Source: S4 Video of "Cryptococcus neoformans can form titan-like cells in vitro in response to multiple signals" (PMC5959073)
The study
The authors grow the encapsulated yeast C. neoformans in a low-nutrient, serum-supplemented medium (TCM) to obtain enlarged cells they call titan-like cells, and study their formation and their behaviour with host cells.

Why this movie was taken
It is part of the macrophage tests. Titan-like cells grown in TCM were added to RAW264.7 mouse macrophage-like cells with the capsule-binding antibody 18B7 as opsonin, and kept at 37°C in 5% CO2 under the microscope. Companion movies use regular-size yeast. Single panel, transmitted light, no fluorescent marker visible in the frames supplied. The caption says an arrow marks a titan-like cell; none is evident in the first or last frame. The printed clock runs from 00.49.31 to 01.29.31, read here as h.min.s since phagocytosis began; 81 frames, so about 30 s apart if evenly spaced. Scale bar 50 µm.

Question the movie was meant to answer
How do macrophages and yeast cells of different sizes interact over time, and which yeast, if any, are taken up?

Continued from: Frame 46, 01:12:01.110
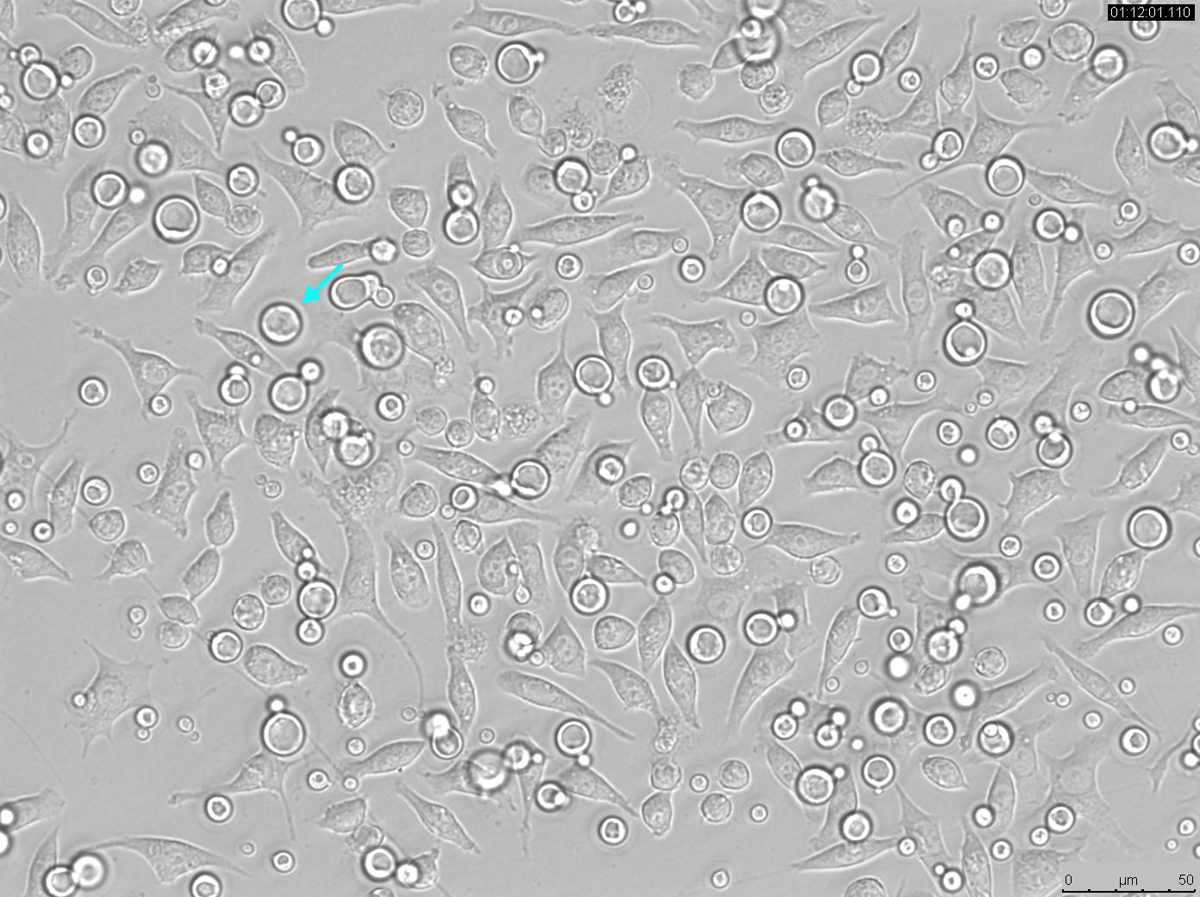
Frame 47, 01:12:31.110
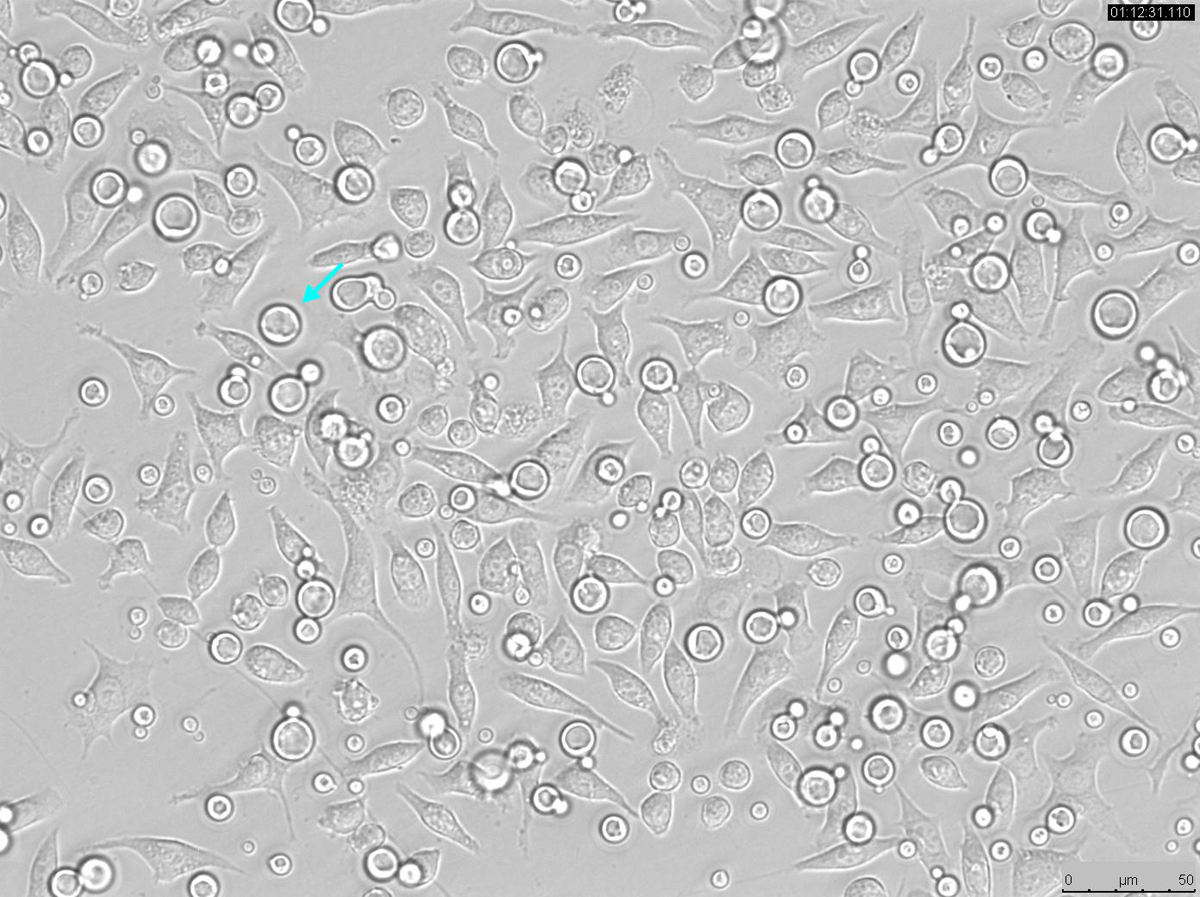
A macrophage left of the upper centre begins to divide. It was an even oval at 01:12 and is now narrower on one side, with one half bulging away from the other. A small bright yeast, probably attached to the upper surface, lies across it. An actomyosin ring tightening at the cell's equator would produce this, though uneven contraction could look alike at this stage.

In the lower left, the granular macrophage broadens again and its margin becomes knobbly. Membrane blebbing is the likely cause: actomyosin pressure pushes membrane out where the cortex is weak. It may be reversible or an early sign of stress. The yeast beside it moves another 2 to 3 µm away, so the reshaping is not drawing that target in.

Nearby, a large budded yeast shifts about 4 µm along the edge of a macrophage that hardly changes shape. Its small companion swings with it, supporting physical attachment. Rolling on a loose capsule-antibody tether fits, as would a push from passing fluid.

The marked titan-like cell stays put and fully outlined.

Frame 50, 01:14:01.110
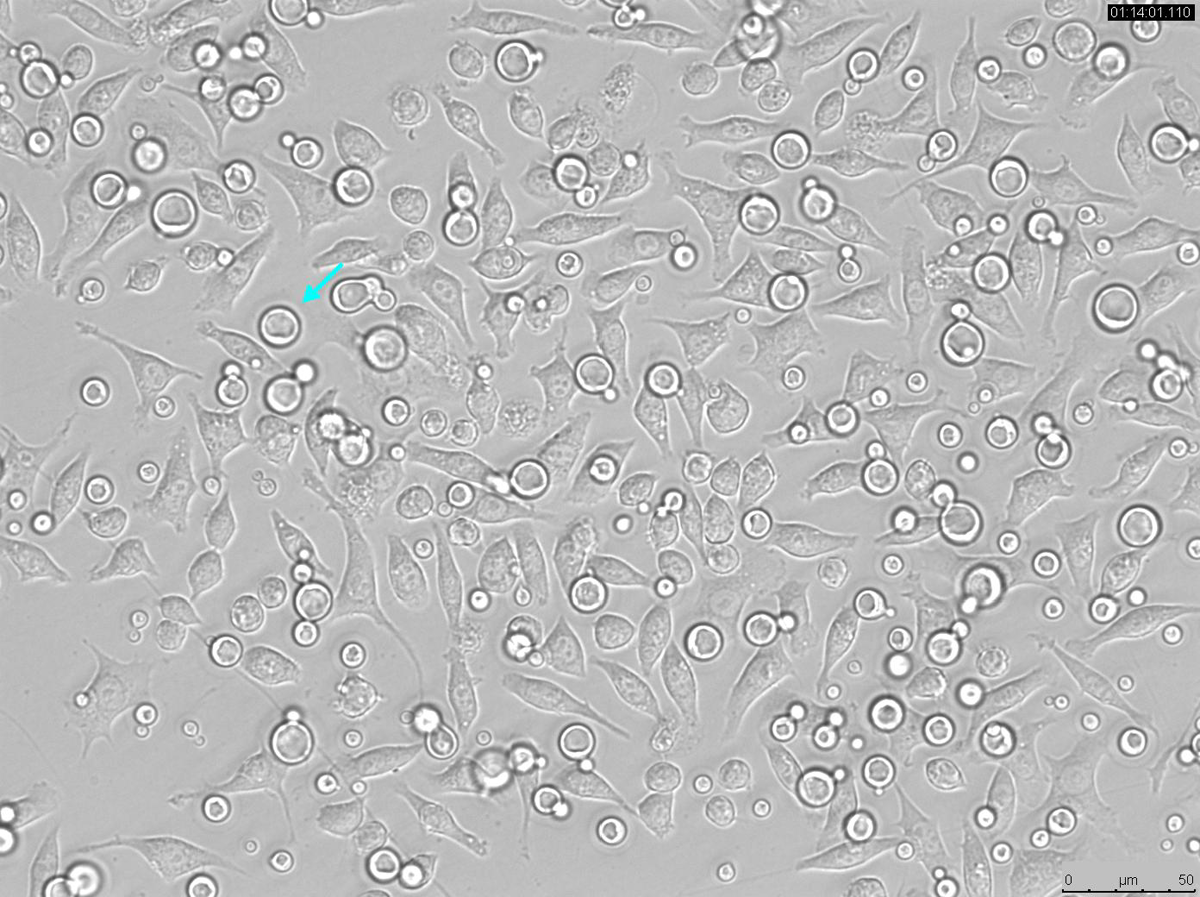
The macrophage left of the upper centre divides: its notch deepens from 01:13 and by 01:14 two rounded bodies lie side by side, with the small bright yeast between them. Cytokinesis takes about a minute and a half, and the yeast remains on the pair rather than being lost, which suggests firm attachment.

In the right half, the larger member of the small budding pair brightens further over its macrophage's margin, and a pale band forms on the host side. This resembles the start of a cup around a target of about 5 µm. Large yeast show nothing similar; the marked titan-like cell shifts about 1 µm and remains fully outlined.

Just above the arrow, the bright rounded body against an elongated macrophage loses its bright edge within 30 seconds, partly rounds again, then flattens into a granular lobe. It bends and spreads, so it is most likely a second macrophage changing shape and not a yeast being swallowed.

In the upper centre, a medium-sized yeast moves about 5 µm closer to the tip of a long macrophage, by traction or drift. The knobbly macrophage in the lower left smooths, then becomes angular.

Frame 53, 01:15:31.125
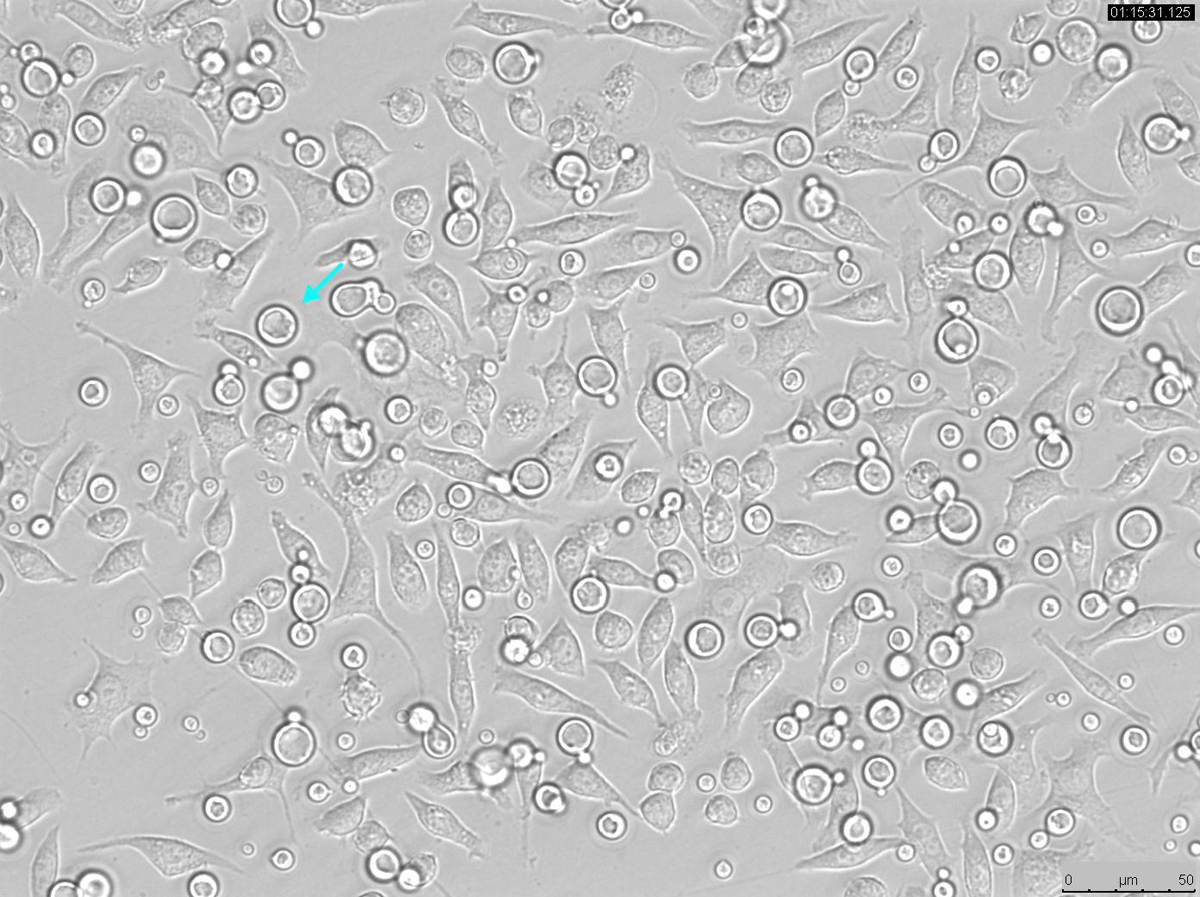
A cup-like structure takes shape around a small yeast. In the right half, the macrophage holding the budding pair draws in from a broad sheet toward a compact wedge, and a pale crescent now curves round the host side of the larger yeast, about 5 µm wide. Its smaller partner stays outside. Fcγ signalling would push actin-rich membrane round the target in this way, though the crescent covers only part of it and some could come from a raised host edge.

Beside the arrow, the bright, rounded body returns against the elongated macrophage, at first irregular and then round within about a minute. A neighbouring macrophage that alternately flattens and rounds up explains this best, so no uptake is involved.

In the lower left, the granular macrophage changes from angular to ragged and knobbly. Renewed blebbing supports repeated cortical contraction, but stress remains possible. A small yeast below it drifts about 3 µm sideways, so contraction is not gathering that target.

In the lower centre, the yeast overlapping a rounded macrophage shifts toward the host's outer edge, as surface attachment would allow. The marked titan-like cell barely moves and stays fully outlined.

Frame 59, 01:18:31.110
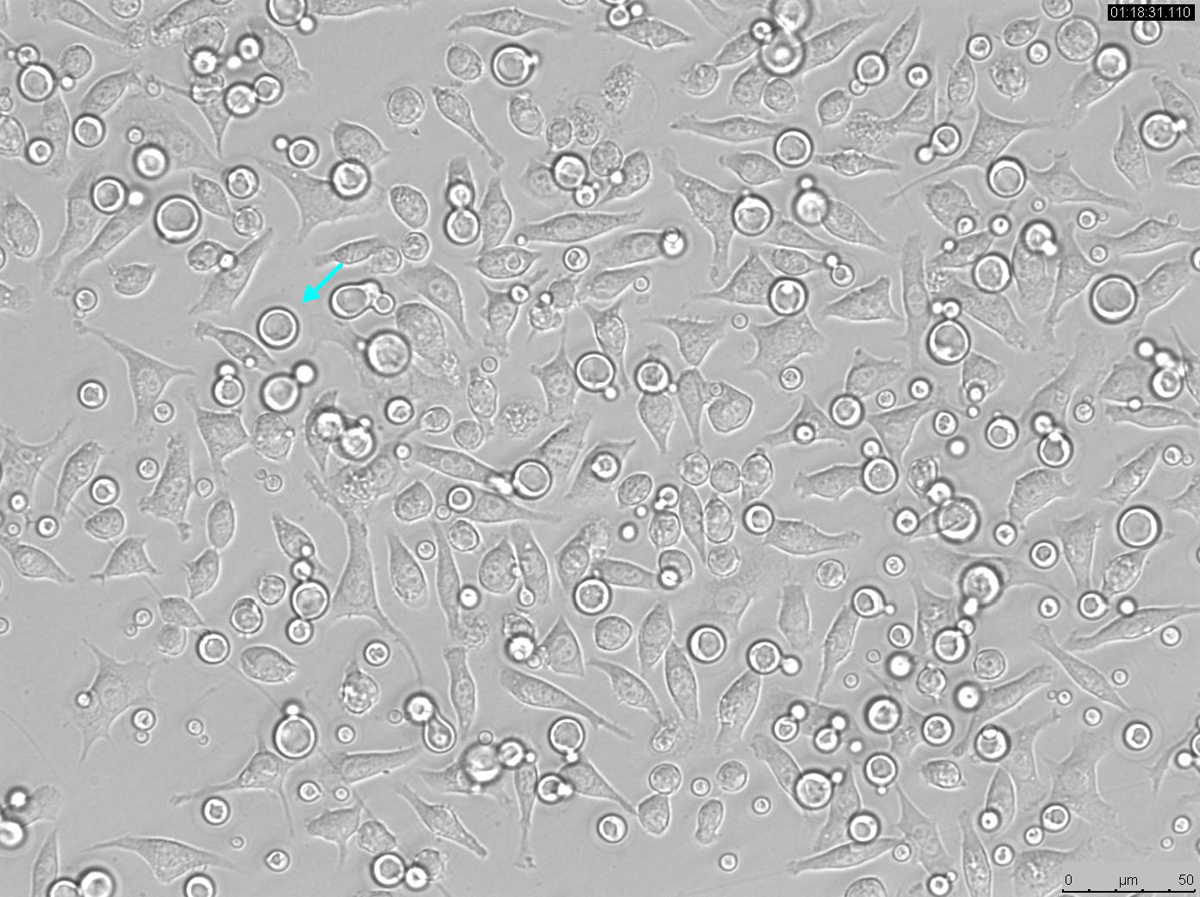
Small yeast give the clearest signs of engulfment so far. In the right half, the macrophage pulls back further and its crescent thickens around the larger member of the budding pair, yet the bud outside remains free, so closure looks stalled. Left of the upper centre, the yeast of about 6 µm taken within a host outline at 00:52 loses the last fringes around it and shows as a thin ring level with the cytoplasm. Sinking into the host fits ingestion well, although lying beneath the cell could look alike.

One macrophage also appears to spread across a large yeast about 16 µm wide in the right half. Its clear interior fills with grey, granular texture over two minutes, and a fine line crosses it. A thin sheet above or beneath the capsule could do this, as could a tilt or focus shift; the ring stays complete.

The yeast are growing too: a large one below the marked cell bears a bud about 2 µm wide that was not visible at 01:07. Nearer the centre, a medium-sized yeast with its own small bud moves about 7 µm to a macrophage tip.

Beside the arrow, the bright rounded macrophage flattens again. The marked titan-like cell remains fully outlined.

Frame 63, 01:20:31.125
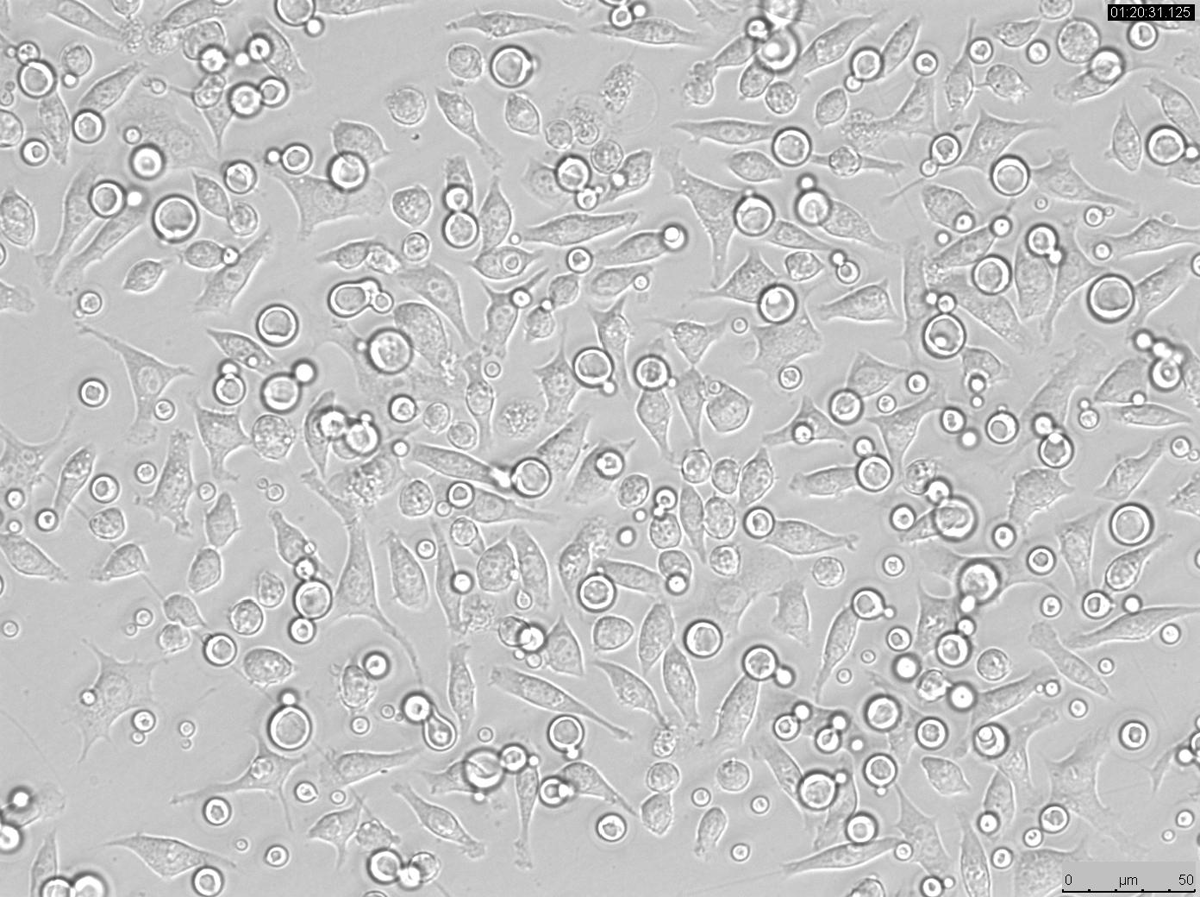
The macrophages still do not engulf any large yeast, and the evidence for spreading at 01:18 weakens. The marked titan-like cell, clear of any host except at its edge, again shows a notch in its grey interior, as it did at 01:15, while barely moving; the arrow is gone after 01:19. Titan cells in other work have a large central vacuole with the cytoplasm pushed to the edge [PMC5959062], so slight rolling or a focus change could alter the interior without a macrophage sheet.

In the right half, the small yeast of the budding pair keeps its pale crescent, with its bud still outside. The partial cup neither closes nor lets go.

In the lower centre, the roughly 10 µm yeast slides about 5 µm across its rounded host to the far margin, which argues against its being inside.

In the lower left, the granular macrophage smooths into an oval and the roughly 9 µm yeast that had moved away comes back about 4 µm, mostly between 01:19:30 and 01:20, to meet its margin, by a retracting tether or drift.

In the upper right, a spindle-shaped macrophage bunches its body into a rounder mass with its thin ends still spread, suggesting cortical contraction.

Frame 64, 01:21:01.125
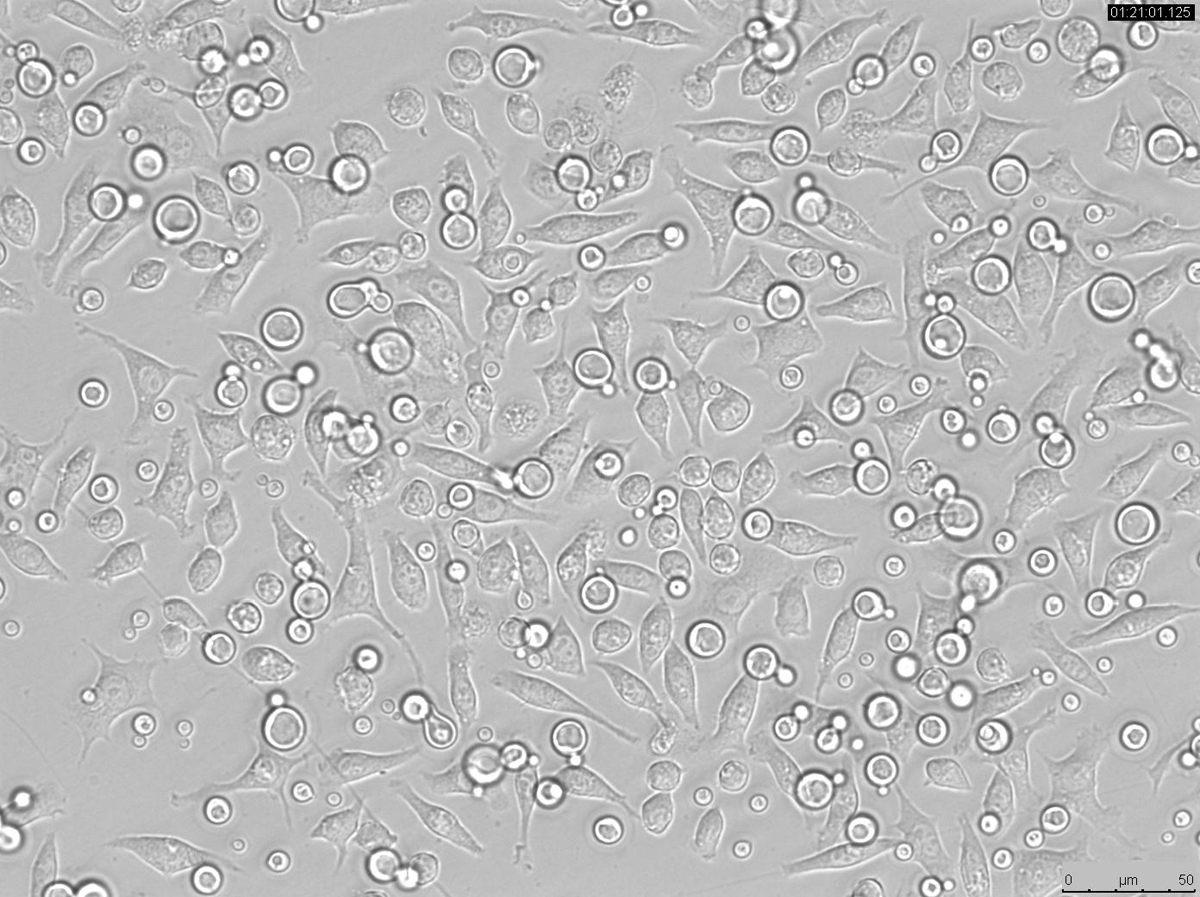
The macrophages keep changing shape at contacts with yeast, but contact still does not progress to visible uptake of any large cell. In the lower left, the granular macrophage draws in and becomes knobbly again, consistent with renewed cortical contraction and blebbing. The roughly 9 µm yeast that had just met its margin slides about 4 µm up the same shoulder toward the host's tip. It stays in contact, so a loose, mobile tether fits; drift along the surface could look alike.

In the right half, a macrophage partly overlapping a yeast about 16 µm wide becomes a thicker, better-defined spindle. Its granular end shows within the yeast's ring, probably because it lies beneath or over the capsule, yet the ring stays complete and shifts only about 2 µm. Overlap in one plane does not show a closing cup.

Near the upper centre, a yeast about 9 µm wide moves some 5 µm closer to an elongated macrophage; traction or drift could explain this.

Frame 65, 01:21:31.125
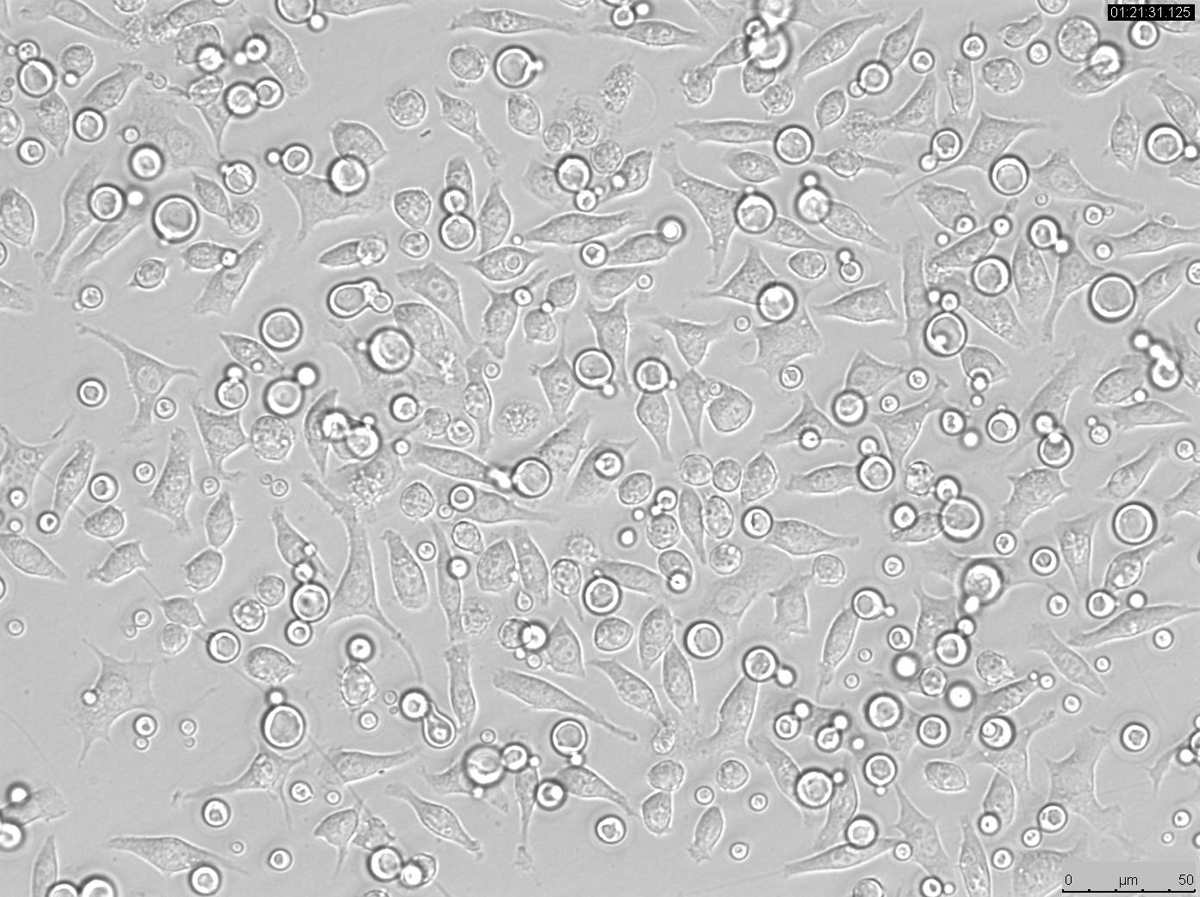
A macrophage in the lower centre rounds up abruptly: within 30 seconds its long body becomes a compact oval and parts from a ragged, knobbly body just above. That knobbly body has lain there through earlier frames as a separate mass, so the macrophage most likely drew out from beneath or beside a blebbing neighbour by cortical actomyosin contraction. A cell splitting in two is unlikely, because no furrow came first, unlike the divisions seen elsewhere in this culture.

Beside the granular macrophage in the lower left, the roughly 9 µm yeast shifts another 5 µm to sit just off the host's upper tip. It keeps close to the cell while wandering round it, as a loose tether would allow, although drift remains possible.

In the right half, the yeast about 16 µm wide regains a clearer interior as the host's pointed end overlaps only its edge, further weakening the idea of membrane spreading across it. Another large yeast nearby changes its interior pattern without moving, probably through slight rolling or vacuole and cytoplasm shifts. No large yeast is visibly engulfed.

